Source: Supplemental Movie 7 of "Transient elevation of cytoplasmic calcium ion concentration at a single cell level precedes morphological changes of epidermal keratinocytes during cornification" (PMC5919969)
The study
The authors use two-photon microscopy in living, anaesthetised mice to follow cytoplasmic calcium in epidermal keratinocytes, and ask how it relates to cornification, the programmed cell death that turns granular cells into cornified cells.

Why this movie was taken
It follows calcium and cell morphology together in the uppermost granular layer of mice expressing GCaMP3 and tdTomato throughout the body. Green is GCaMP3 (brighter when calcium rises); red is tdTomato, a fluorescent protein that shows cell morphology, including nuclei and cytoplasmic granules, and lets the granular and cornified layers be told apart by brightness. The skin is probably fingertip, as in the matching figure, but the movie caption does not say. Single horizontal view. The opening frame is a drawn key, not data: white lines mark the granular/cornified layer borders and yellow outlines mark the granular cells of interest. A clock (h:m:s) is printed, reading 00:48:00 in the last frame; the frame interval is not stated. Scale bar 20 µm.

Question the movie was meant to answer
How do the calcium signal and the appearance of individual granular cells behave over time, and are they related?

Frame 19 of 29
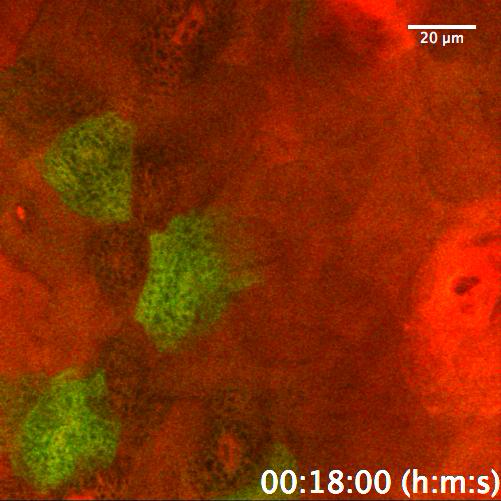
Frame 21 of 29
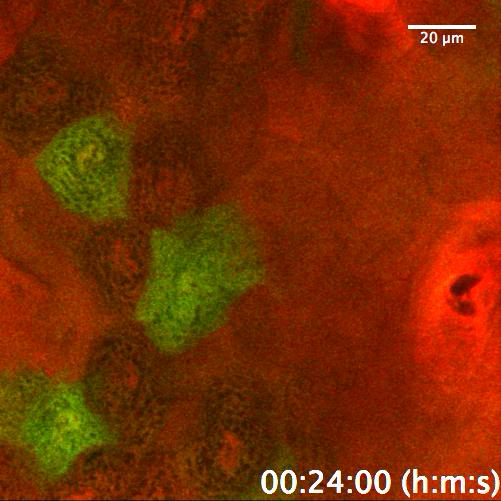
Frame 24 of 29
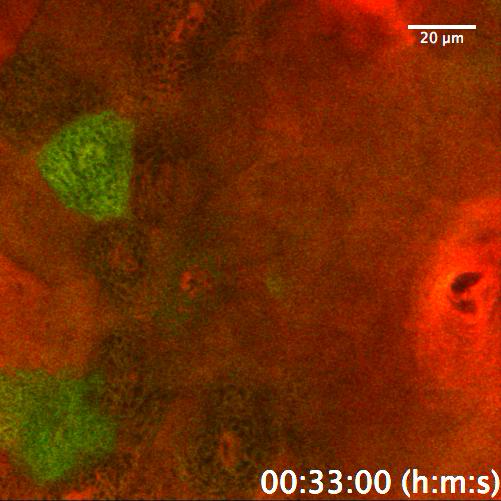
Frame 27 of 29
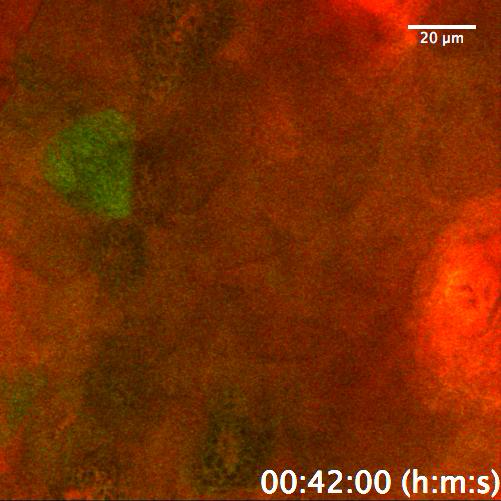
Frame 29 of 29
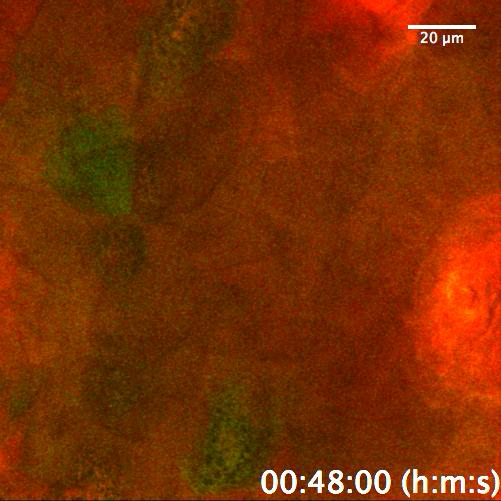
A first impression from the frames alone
A small GCaMP3-positive patch stays at the cell's tip after the cell body has lost its signal. Seen: up to 27 min the central cell's point is continuous with its GCaMP3-bright body. At 30 min the body is dimmer and has a smooth outline, and a small separate patch lies where the point was. At 33 min the body holds only a trace, yet the patch is still visible. It is weaker at 36 min and barely detectable by 39 min. Inference: the tip may be a separated compartment (a pinched-off process or a fold sealed off from the body) that keeps high calcium or a less acidic pH for longer. It could instead be a sliver of another active cell under the cornified edge. The notes do not mention it. If it belongs to the same cell, the GCaMP3 loss is not uniform through that cell.

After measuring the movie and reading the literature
Late green patch beside a dying skin cell
Beside 1 of 3 skin cells seen to lose their calcium signal and become dead surface cells, a small green patch brightened about 3 micrometres beyond the cell's tip; the tip itself went dark with the cell, and a single image plane cannot show whether the patch belongs to that cell or to a neighbour.

The deciding test cannot be run: one plane, no membrane label, so who owns the patch is untested.

The first reader saw a green patch remain at the point of the central granular cell after its body went dark. The patch is real: at 30 and 33 min it exceeds its surroundings by 18 and 17 green counts, while the same mask on quiet cornified skin never exceeds 6, and it stays above that to 42 min. Drift and colour bleed do not explain it. It occurs at 1 of 3 cells that finished losing signal; a rim search found no comparable persistent spot at the other two.

It is not a remnant of the measured tip. It lies about 3 µm beyond the tip's usual edge, near background for the first 18 min. There green rose from 11 to 24 counts between 27 and 30 min, as the body fell from 71 to 33. The tip kept 33% at 30 min and 6% at 33 min, the body 47% and 19%. A faint streak beside the tip is visible at 24 min, and at 27 min the drawn-out tip touches the site.

The likeliest account is optical: an edge of an adjacent active cell (about 45%), or a lobe or flank of the same cell (about 33%), coming into the plane as depth or shape changes. Granular cells interlock at different heights (PMC5127639) and in a human model swell and flatten during this step (PMC7099034). At the bottom-left cell an adjacent cell stays bright after it fades. The source paper's Fig. 4b shows a calcium-high cell with a separate-looking edge lobe of similar size, ownership unstated.

Several results go against the neighbour reading. There is no specific halo, no red dip, and no cell body; depth proxies do not shift uniformly; and the authors say active cells rarely overlap in position. Also, signal loss is not even in every cell: in the triangular cell the middle kept 39% at 45 min and one corner 84%. That keeps a separately fading compartment alive at about 12%, though those parts fade in place and do not brighten.

The paper does not report the patch. Fig. 5c has one trace per channel, and the cells in Figs 5d and 6a show no obvious remnant. Movie 6, at 20-min steps, cannot test it. I class it as most probably an optical-section effect: one event, cause inferred, low interest without a z-stack.

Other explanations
1) Same cell: a lobe or thin flank under the cornified edge, seen as the cell changes shape or depth (about 33%, raised after the second check). For: contact with the drawn-out tip at 27 min; Fig. 4b shows 1 calcium-high cell in hind paw with a separate-looking edge lobe of about 5 x 11 µm (by eye) set off by a dark groove (its ownership is not stated either); granular cells swell and then flatten in depth in a human model (PMC7099034). Against: green was near background there at 0-18 min and rose. 
2) Sealed or separately regulated compartment keeping calcium or a higher pH, the first reader's idea (about 12%). For: uneven fading does occur in 1 other cell, the triangular one: at 45 min its middle kept 39% of its 27-min signal, left lobe 54%, lower-right corner 84%. Against: those parts are inside the outline and fade in place, none brightens; the triangle's red also falls, so depth may explain it; the central cell's tip was not retained; not seen at the 2 other finished cells. 
3) Change in the overlying dead cell or the space between cells (about 8%). For: no red dip; a several-count rise around the patch. Against: one compact spot. 
4) Noise, drift or colour bleed (about 2%). Against: above all shifted masks from 30 to 42 min, no red contrast.

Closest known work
Nearest: PMC5919969 (the source, opened): whole-cell calcium rise and loss before cornification; Fig. 4b shows an edge lobe on a calcium-high cell but no time course. PMC7099034 (opened, passages): 3D live imaging of cornifying granular cells, which swell in z and then flatten; same transition, but a human equivalent with no calcium reporter. PMC5127639 (opened, passages): granular cells interlock at different heights, so slivers of neighbours in one plane are expected; no calcium. PMC10744242 (opened, passages): review saying calcium stays high while pH falls in SG1 cells; acid dimming of GCaMP3 is my inference from it; the primary 2021 PNAS paper it cites was not found by search and not read. Left as new: only one unexplained patch with a time course, no mechanism.

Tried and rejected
Drift: too small, x component in the wrong direction. Noise: rejected by shifted masks. Colour bleed: red contrast near zero. Retained tip: the tip decays at least as fast as the body. Hidden-cell halo: came out against my preferred reading. Red-dip test: no dip, also against it, but weak. Rim search on 3 cells: only the central cell has a persistent spot. Depth proxy: red relative to background fell at two neighbours (1.09 to 0.82, 1.12 to 0.85) but only 0.93 to 0.76 and back to 0.85 at the third, so not a single clean depth shift. Uneven fading in the triangular cell: found, against the idea that loss is uniform in every cell. Movie 6: a few small bright rings away from just-faded cells by eye; too coarse in time.

